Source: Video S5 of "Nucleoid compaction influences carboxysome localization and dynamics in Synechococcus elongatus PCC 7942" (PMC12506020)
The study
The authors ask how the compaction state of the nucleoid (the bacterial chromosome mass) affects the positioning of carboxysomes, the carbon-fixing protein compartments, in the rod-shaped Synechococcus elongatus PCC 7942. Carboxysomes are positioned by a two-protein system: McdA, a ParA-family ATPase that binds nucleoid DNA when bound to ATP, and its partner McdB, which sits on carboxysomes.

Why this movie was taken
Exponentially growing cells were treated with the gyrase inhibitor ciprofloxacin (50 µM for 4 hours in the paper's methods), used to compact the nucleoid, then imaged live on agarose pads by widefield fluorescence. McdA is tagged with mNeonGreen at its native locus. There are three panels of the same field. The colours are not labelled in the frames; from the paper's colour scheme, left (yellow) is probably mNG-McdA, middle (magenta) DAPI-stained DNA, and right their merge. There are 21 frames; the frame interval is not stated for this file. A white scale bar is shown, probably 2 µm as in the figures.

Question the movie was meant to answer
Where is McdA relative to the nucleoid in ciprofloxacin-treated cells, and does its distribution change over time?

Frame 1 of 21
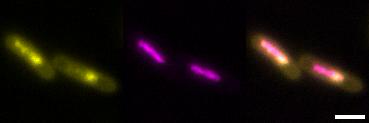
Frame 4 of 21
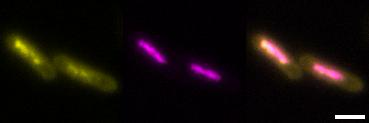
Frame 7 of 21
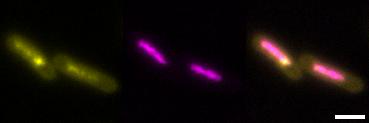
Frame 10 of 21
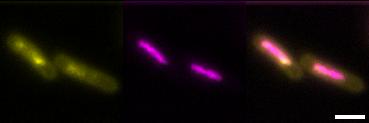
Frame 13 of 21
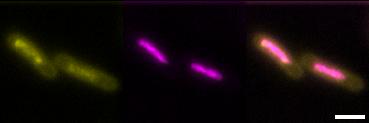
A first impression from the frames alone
End-to-end McdA switching becomes slower and less orderly during the recording, while the DNA track stays the same. Seen: McdA is richest at the neighbour-facing nucleoid end in frame 1, the outer end by frames 4-5, and the neighbour-facing end by frames 7-8. The next clear outer-end state appears only at about frames 18-19, after near-even and multi-spot stages in frames 11-17. The later peak is also weaker than the frame 8 peak. The DAPI-stained rod does not visibly change, so further compaction is an unlikely cause. Inference: the system may move from a two-end oscillation toward a several-site or fluctuating state as usable McdA, ATP or energy state falls, perhaps from illumination or the drug. Alternatively, it may be intrinsically noisy. With barely two cycles, a trend cannot be separated from chance.

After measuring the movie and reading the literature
McdA switching fades with or without the drug
One antibiotic-treated cyanobacterium moved McdA between the ends of its DNA quickly and then took about four times longer, but the accompanying fade also appears in all four oscillating untreated cells, so the drug need not be the cause.

The tests that would settle this claim, varied light dose, background from cells without mNeonGreen, and longer recordings, cannot be run on these files. The chance test that could be run is only suggestive, and the drug-specific reading fails against untreated cells.

McdA binds the chromosome and moves carboxysomes. In one of two treated cells it does change ends as described: rich at the neighbour-facing end, then the outer end by frames 4-5, back by frames 7-8, nearly even through frames 11-17, and outer again by frames 19-21. Clear states begin at frames 4, 7 and 19. The DNA rod stays the same size and sharpness. The other treated cell is ambiguous, with repeated build-up at one end near frames 5, 10 and 15.

Part of the late weakness is bleaching. Nucleoid signal falls from 144 to 91 grey levels while the cytosol end falls from 66 to 50. Cytosol-subtracted late asymmetry reaches about 0.5, above the earlier outer-end state at 0.31 but below the frame 8 state at 0.69. The number of spots does not rise.

I had first thought bleaching over background enough. A further test speaks against that. After removing nearly the largest constant background the data allow, mean asymmetry still falls in six of six oscillating cells, four untreated and two treated, and frame-to-frame change falls in five of six. A noisy oscillator with fixed properties produces a last interval as long as 12 frames in 7-8% of runs, and a fourfold jump in 5-6%; a looser ratio test gave 24%. All were chosen after seeing the trace.

Slowing is less general than fading. Among four untreated oscillating cells only 'mid' slows markedly, from 4 to at least 16 frames; the rest do not clearly slow.

The paper reports robust oscillation. Its five treated kymographs already include an uneven one, and per-time-point normalisation hides any fade. Irregular ParA switching is known for the F plasmid.

I favour irregular switching plus bleaching (about 55%), with damping by imaging or pad conditions a serious rival (about 35%). Loss of ATP or usable McdA caused by ciprofloxacin is unlikely (about 5%). What is seen is a fade in six cells from two fields and a slow switch in one treated cell; why is untested.

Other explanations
1. Imaging- or pad-dependent damping, independent of drug (about 35%). For: residual fade in 6 of 6 oscillating cells across both movies; untreated 'mid' dwells 4 and then at least 16 frames; at an inferred 3 min per frame, untreated periods exceed the published 15.3 min per 3.3 um. Against: the other three untreated cells do not clearly slow ('left' 5, 5, 4, at least 7; 'right' 9, at least 10; 'top' threshold-dependent); some published 60-min kymographs stay regular; the correction assumes constant background; illumination is not given. Six cells in two fields are not six independent experiments.

2. Ciprofloxacin-driven loss of ATP or usable McdA during the recording (about 5%). For: apparent bound fraction falls 0.54 to 0.44 in A; the paper suggests ATP loss in stationary phase and darkness. Against: the fade occurs in untreated cells, bound fraction is confounded by background, and the paper reports robust oscillation after 4 h of drug.

3. Ongoing DNA compaction, drift or defocus (under 5%): nucleoid length, width and sharpness are stable; focus in the McdA channel was not separately tested.

4. Carboxysome rearrangement or switch to several sites: carboxysomes are not shown; peak counts do not rise.

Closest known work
Nearest: PMC12506020 (source, passages and Methods opened): same strain type and drug, oscillation over compacted nucleoid, uneven dwells plotted. Left as new: only the within-recording fade shared by treated and untreated cells, cause unknown.
PMC6328274 (passages opened): mNG-McdA oscillates in at least 99% of untreated cells, 15.3 min per 3.3 um; the passages read report no within-recording fade.
PMC11067062 (passages opened): F-plasmid ParA flips between nucleoid lobes, sometimes uninduced; same kind of irregular switching, different cargo and organism.
PMC6638844 (passages opened): model in which ParA amount, hydrolysis and substrate length separate oscillating from decaying dynamics; theory only.
A search for light-induced slowing of Min or ParA oscillation returned no direct match.

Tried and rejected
Rejected: drift and DNA reshaping; splices or duplicate frames; large-scale saturation; rising spot number; drug-specific fading, since 4 of 4 oscillating untreated cells fade. My own first reading, that bleaching over background explains the fade, was weakened by a check. Not run: light-dose, no-mNeonGreen background and longer recordings do not exist here; stationary movie viewed but not measured. Threshold caution: switches of 'top' and B depend on threshold. Positive control for the measure: untreated 'right', AI -0.50 to +0.69 to -0.50.

